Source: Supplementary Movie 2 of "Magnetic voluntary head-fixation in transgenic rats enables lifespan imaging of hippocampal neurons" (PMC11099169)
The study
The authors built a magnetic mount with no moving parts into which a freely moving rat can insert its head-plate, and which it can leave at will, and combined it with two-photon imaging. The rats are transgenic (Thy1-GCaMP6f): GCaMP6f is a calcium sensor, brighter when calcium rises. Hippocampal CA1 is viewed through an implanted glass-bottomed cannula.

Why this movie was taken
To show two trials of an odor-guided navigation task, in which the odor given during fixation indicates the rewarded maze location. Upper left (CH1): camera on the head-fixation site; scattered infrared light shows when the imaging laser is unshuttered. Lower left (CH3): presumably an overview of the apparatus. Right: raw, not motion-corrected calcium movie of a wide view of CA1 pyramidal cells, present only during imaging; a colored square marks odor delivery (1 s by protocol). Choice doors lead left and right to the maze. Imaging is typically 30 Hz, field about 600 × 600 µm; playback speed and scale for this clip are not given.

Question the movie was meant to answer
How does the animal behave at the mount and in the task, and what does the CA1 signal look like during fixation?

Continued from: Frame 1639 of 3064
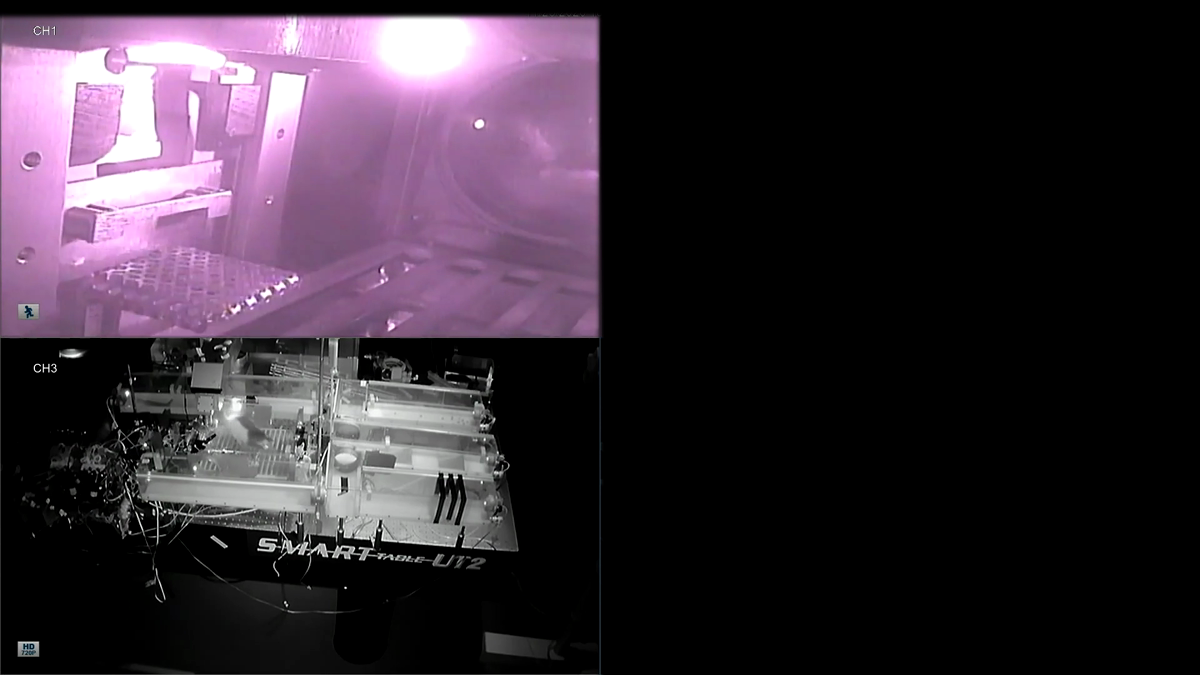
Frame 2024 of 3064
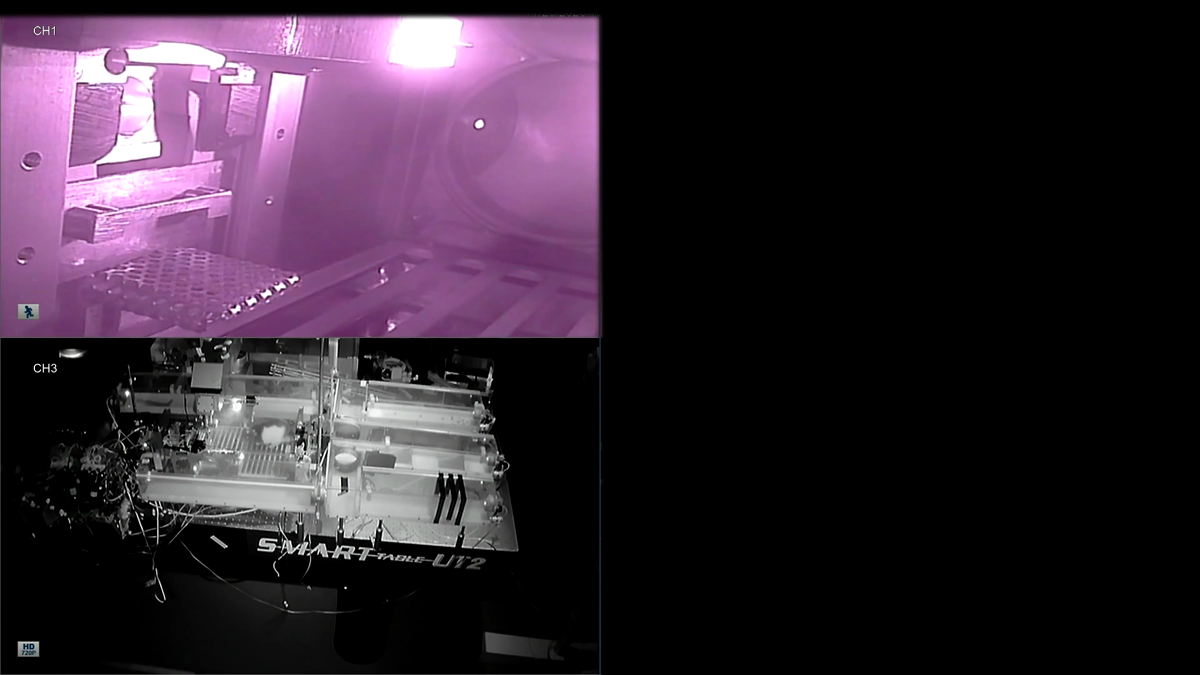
The rat delays its second fixation, but it uses the interval to turn itself round to face the mount. It first stands on the maze side of the chamber with its head pointing away from the mount and its tail toward it. While it stands there, the pivoting arm at the near door swings back and that doorway is covered again, so the chamber is closed behind it. The rat then moves its head across the maze-side wall, curls tightly and reverses its body, ending with the glints of its implant on the mount side. No head enters the mount.

The body is reoriented by stepwise bending in a small area, which probably combines trunk flexion with side-stepping of the limbs. The curled postures could include brief grooming or sniffing at the maze-side wall, since paws and snout are not resolved, but the net result is a half-turn toward the mount.

Being in the chamber does not commit the animal to docking straight away. Door closure removes the route back to the maze and may help to mark a new trial, while motivation probably sets when the rat docks. CA1 remains unimaged, so any activity during this self-chosen interval is lost.

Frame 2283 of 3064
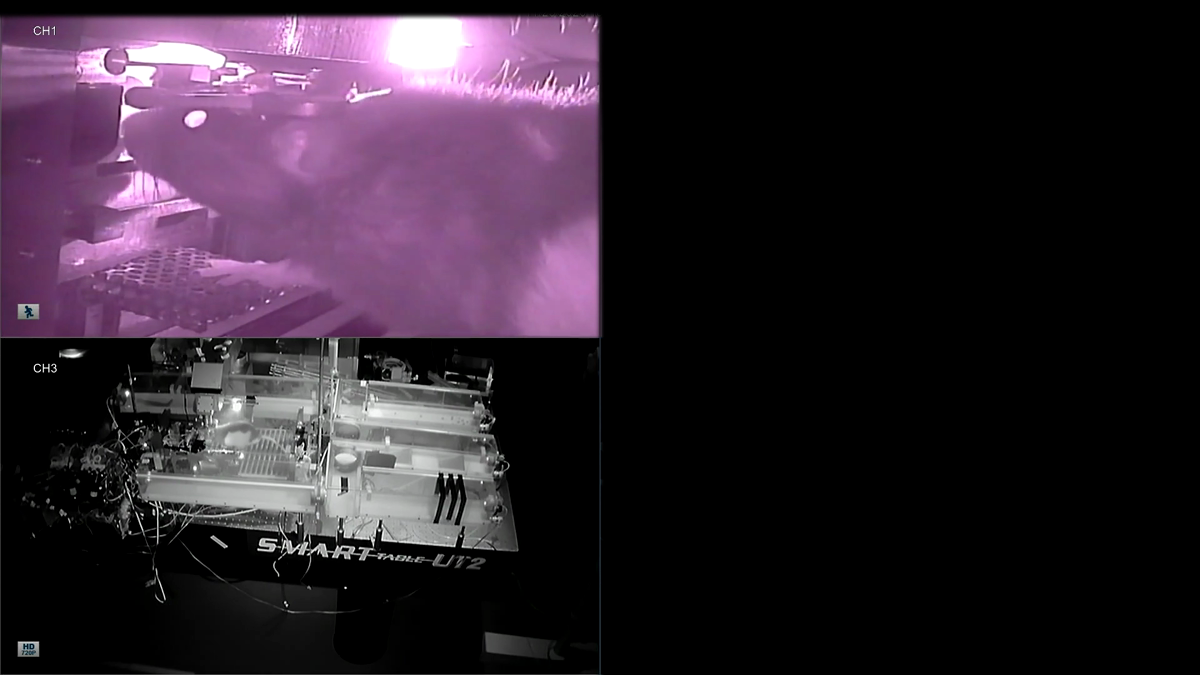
The rat ends its wait and commits to a second docking. For most of the interval it stands nearly still on the maze side of the chamber, already facing the mount, so waiting is a better reading than grooming or inspecting a door. It then walks straight forward: whiskers and snout come in low beside the mount, the head with its plate follows, and by the end the head is raised and level inside, the plate close to the overhead mount and a forepaw spread on the platform.

The long, oriented wait followed by a direct entry suggests a motivational threshold, or a cue that is not visible here, releasing a well-learned motor sequence, probably through striatal circuits. The same braced posture as in the first trial supports a practised routine. The whiskers reach the opening before the plate does and could help guide alignment.

The plate looks near its seat, but one view cannot prove a stable hold. With no laser scatter and a blank calcium panel, CA1 imaging has not begun.

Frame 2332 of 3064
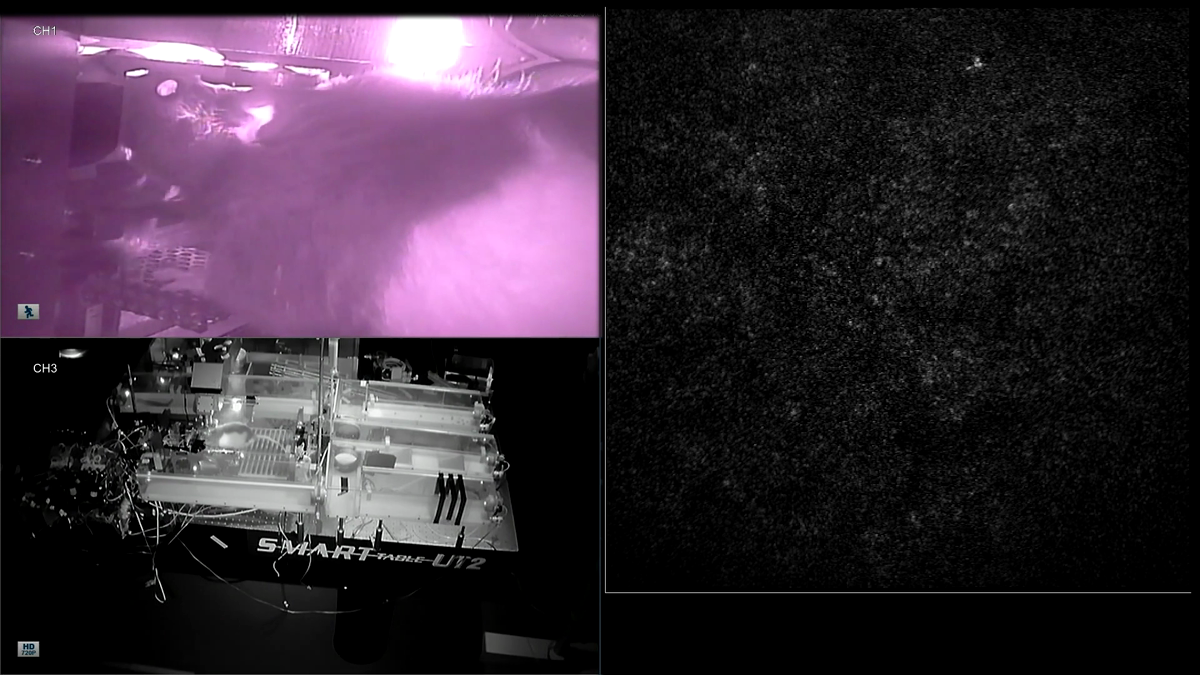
The rat completes its second docking and holds still enough for imaging to begin, so CA1 becomes visible again. The plate was near its seat rather than at it in the previous note: the eye still moves forward and slightly up, then stays almost fixed while the dark shoulders and pale trunk keep advancing. As in the first trial, the skull stops before the body, consistent with the mount taking up the push. Laser scatter then lights the ear region as the calcium image appears, after a short seated delay that probably lets the system confirm stable fixation.

No odor marker is present, so this is pre-cue activity. One compact spot, probably a pyramidal cell body, stands out; the same place was several times dimmer throughout the first fixation, so the cell is probably firing, or fired during docking, rather than being bright at rest. As in the first trial, activity is already under way when imaging starts.

The same cells lie in the same places as in the first fixation, to within about a pixel. That fits precise repositioning, but alignment during processing would look the same, so this panel alone cannot measure brain motion. In other work, CA1 at this stage can carry place or expectation signals, but none can be identified here.

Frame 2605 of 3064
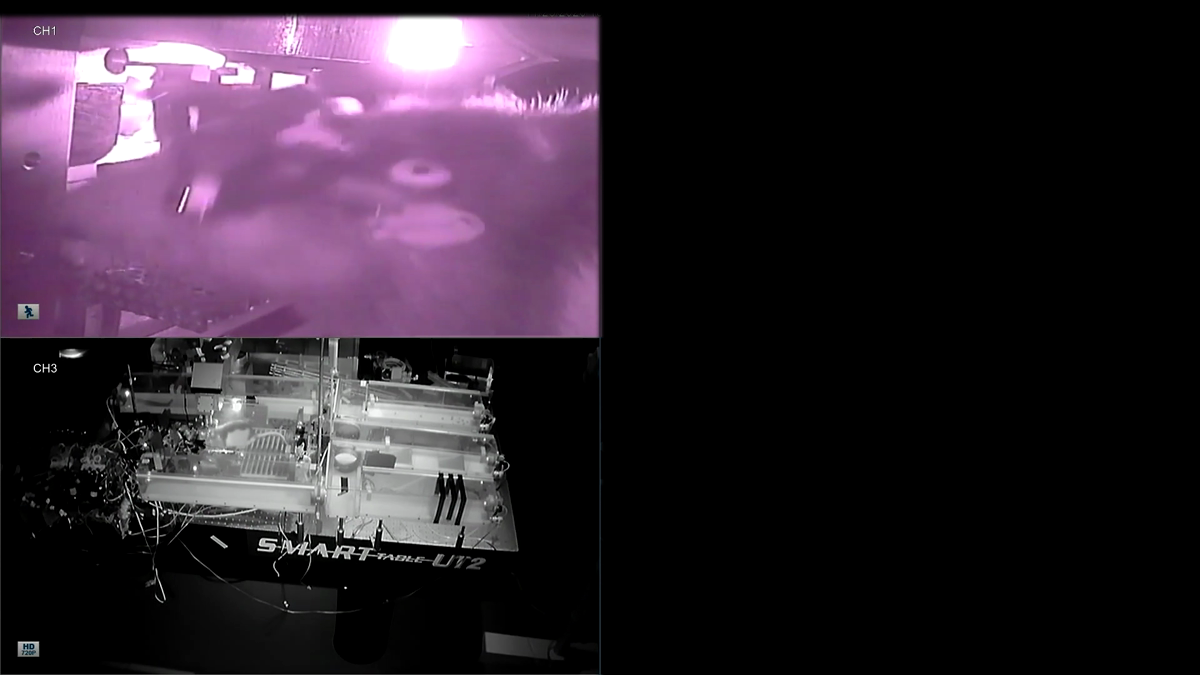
The rat samples the second odor while fixed, then releases itself as the doors open. The odor marker differs from the first trial's, so this is probably the other odor. The eye keeps its place while a forepaw lifts and spreads onto the platform; the lit skin at the ear slides forward and back, so soft tissue moves over a held skull.

Different CA1 cells brighten one after another. The compact spot from the previous note fades during the odor, which favours transient firing. A second probable soma flares soon after odor onset, an elongated profile, possibly a dendrite, brightens later in the odor, and other small spots rise at about its end or afterward. One further soma flickers during the odor and then climbs to about three times its earlier brightness late in fixation, so it is probably firing repeatedly. In other work, odor-specific CA1 sequences tile a cue and delay (PMC12588557), but one trial cannot separate odor memory, elapsed time or preparation to leave from chance ordering.

Imaging stops while the head is still seated. The rat then eases its head back; the near-door arm begins to swing after the same delay as in the first trial, and the head drops out almost at once, exposing its implant. The choice is still to come.

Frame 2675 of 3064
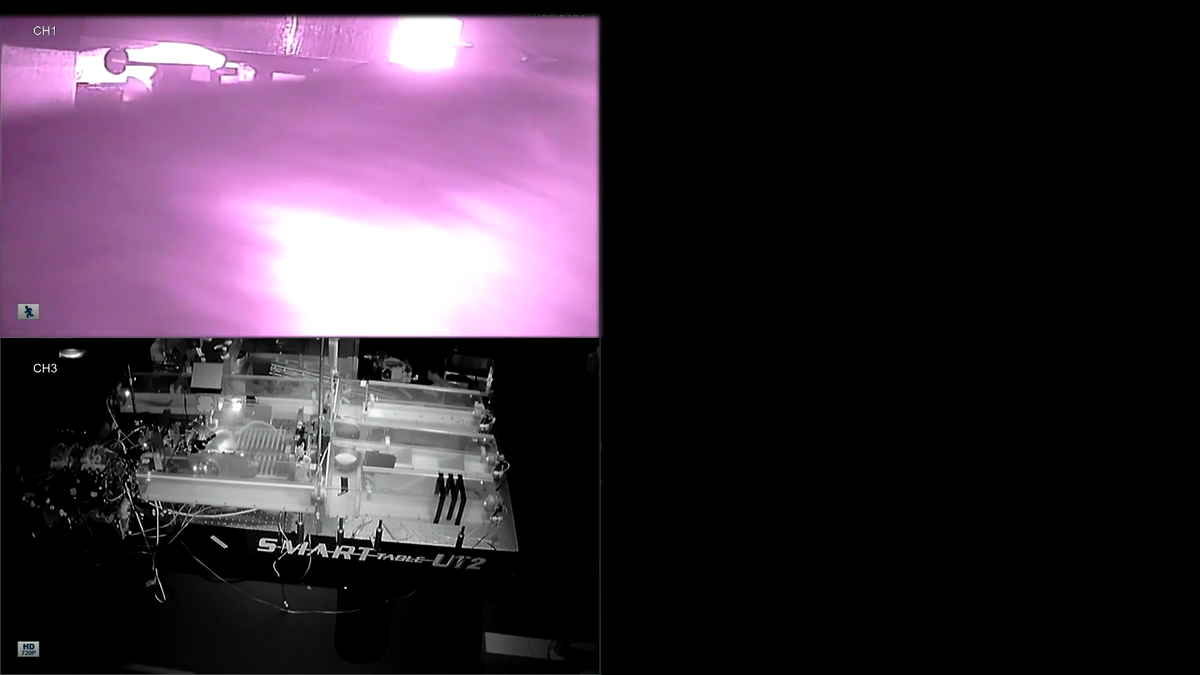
The rat turns its release into a retreat on the near side, with a pause that matches the opening of the door. Its head drops below the mount and comes closer to the camera, bringing the head-plate and implant into clear view, while the near-door arm is still swinging. The head then stays almost still, low over the platform, until shortly after the arm has stopped, and dips out of sight toward the near wall. The trunk follows, and by the end a pale flank sweeps close past the camera, brightly lit by the nearby infrared lamp.

In the first trial the head came free late in the door movement; here it comes free early. The hold therefore probably reflects waiting for the doorway to clear, though sniffing the platform, settling the limbs or completing a decision would look similar. The implant moves freely with the skull, so the magnets no longer hold it. Brainstem and spinal circuits probably then bend the trunk to lead the body round.

The head has gone toward the near wall, whereas in the first trial the body turned to the far side, so the turn already hints at the opposite choice. CA1 is again unimaged.

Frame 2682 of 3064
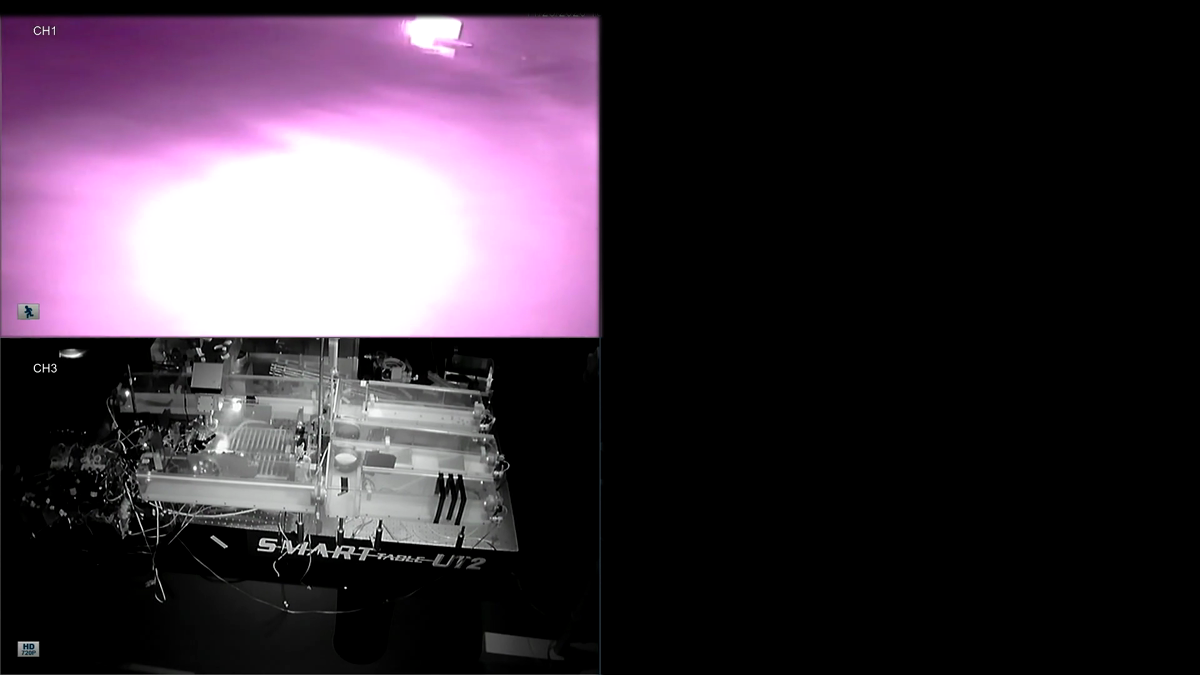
The rat continues its turn and its head reaches the near doorway. In the overview, small glints, probably from the implant, appear in the oval doorway of the near wall, while the pale hindquarters light up just inside the chamber and the tail swings after them across the bars. At the mount, the pale flank rises until it hides almost all of the view and its lit patch broadens as the fur nears the infrared lamp, so this brightening is not laser scatter or fixation.

The head therefore leads the body into the turn. Such a tight turn probably combines trunk bending on one side with unequal stepping of the left and right limbs, set by descending brainstem commands to spinal circuits. The turning head also drives the vestibular canals, which in other work update head-direction cells.

The head is at the door rather than clearly through it, but the near-side choice is now probable, opposite to the first trial. CA1 remains unimaged as the odor information, if retained, is put to use.

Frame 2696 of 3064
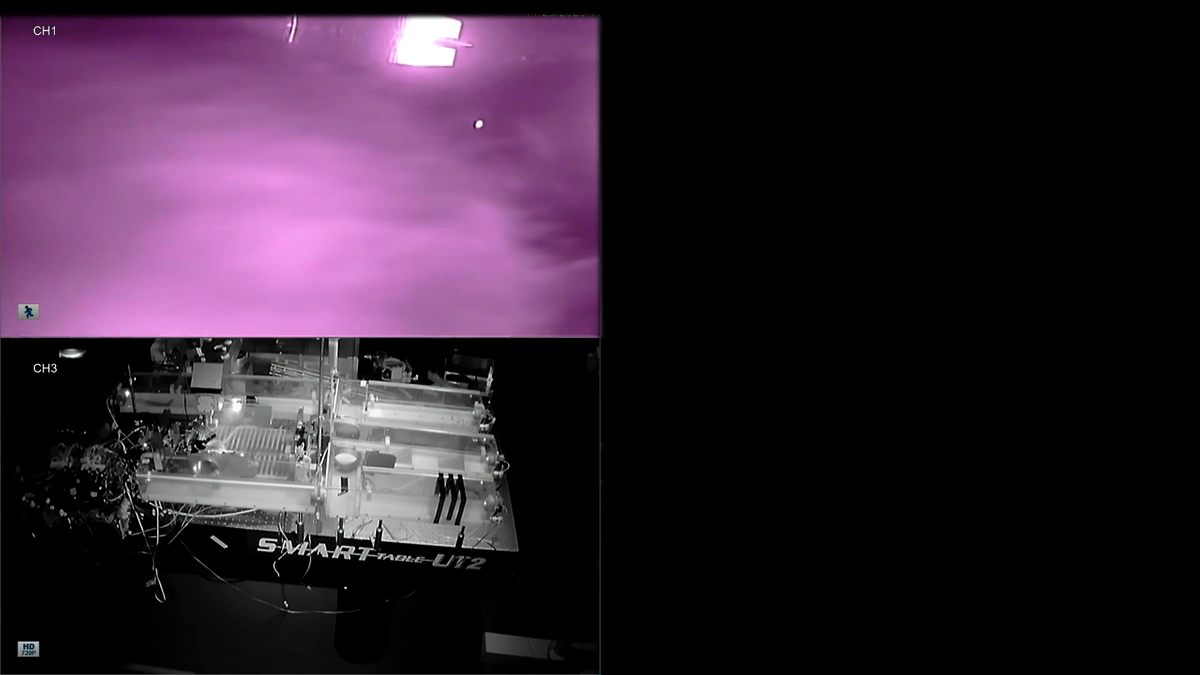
The rat pushes its foreparts into the near doorway, so the choice is being expressed even while its flank still covers the mount. In the overview the dark hood fills the oval opening in the near wall, the body disappears from the barred floor, and only the tail still trails across the bars. At the mount, the intensely lit patch on the flank shrinks quickly and disappears as the trunk moves away from the infrared lamp; this fading says nothing about CA1.

The sustained sweep fits one continuous movement in which the head leads, trunk muscles hold a bend and the hind limbs step after it. Squeezing through an opening close to its own body width probably also uses whisker and flank contact to steer.

The crossing is not complete, and the rat could still back out, but its foreparts are committed to the near side. Imaging remains off, leaving any memory of the odor unobserved.

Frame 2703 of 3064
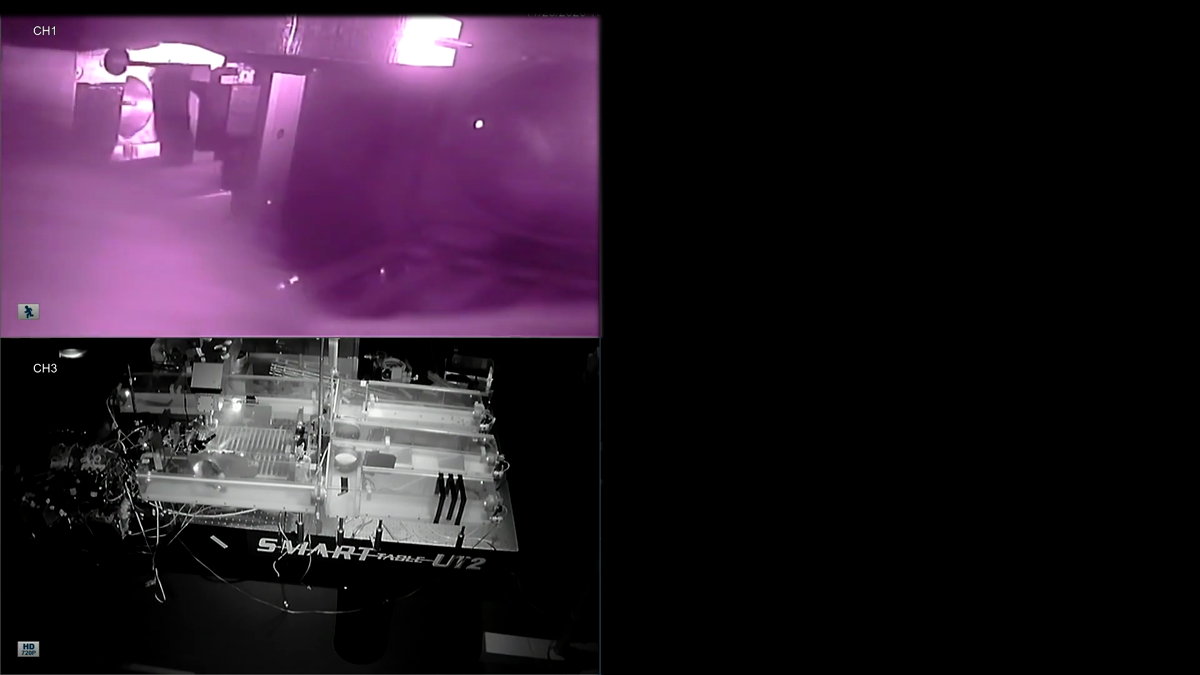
The rat's head emerges on the other side of the near door, so its second choice can now be read: the near side, opposite to the first trial. In the overview the dark head with its glinting implant appears in the near corridor, the hood and a pale edge of trunk fill the doorway, and the tail still lies across the bars. At the mount the pale fur withdraws abruptly, uncovering an empty mount, with only a blurred band of trunk left low beside it; the dark area beyond is probably shadowed chamber.

Head first, then shoulders, then hindquarters is the order expected when a rat threads its body through an opening, with the hind limbs probably providing the push.

CA1 remains unimaged, so nothing here shows whether the choice rests on the odor, on a habit of alternating, or on a side preference.

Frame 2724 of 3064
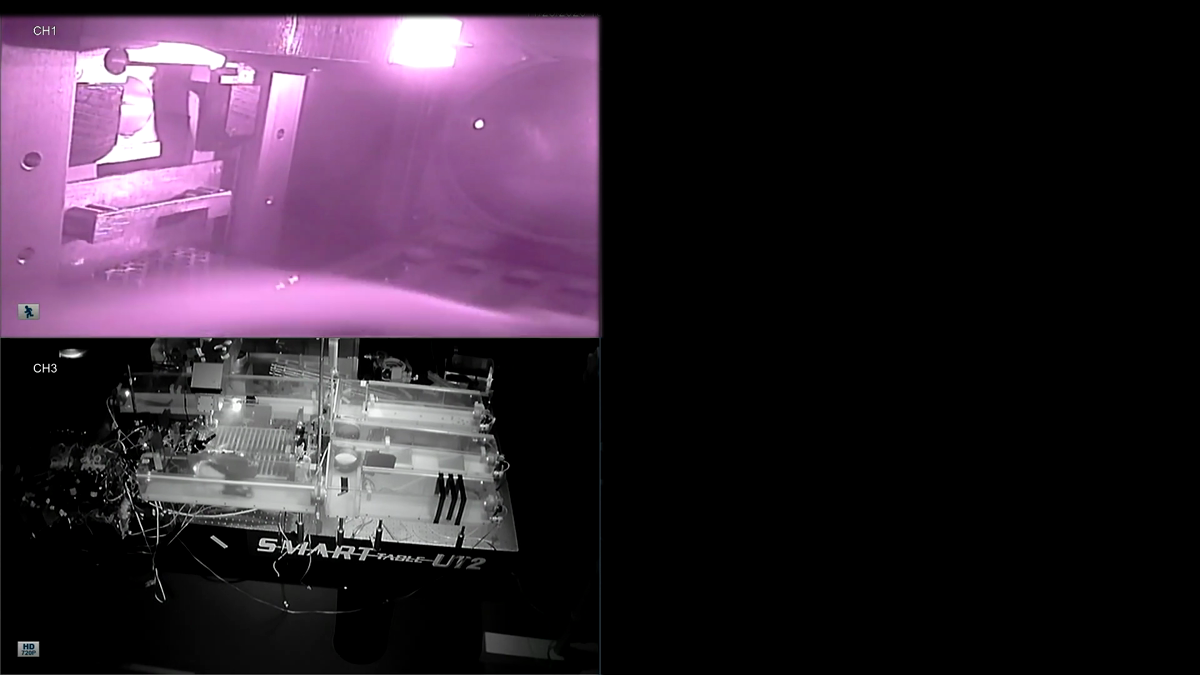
The rat draws the rest of its body through the near door and into the corridor. In the overview the head and dark hood turn and advance along the near corridor toward the maze, then the pale hindquarters follow through the oval opening, and the tail slides off the barred floor. At the mount, the low fur clears completely, exposing the empty platform. After a brief gap a smooth, pale, brightly lit band rises close to the camera; it is probably the tail, lifted as the hindquarters pass the doorway beside it.

The rat is thus leaving the chamber rather than moving about inside it. The body bends sharply as it clears the door and lines up with the corridor, which probably needs coordinated trunk bending and stepping, and a raised tail may help with balance.

Compared with the far-side exit of the first trial, this is a clear opposite choice. CA1 remains unimaged, so any cue or route signal is unobserved.

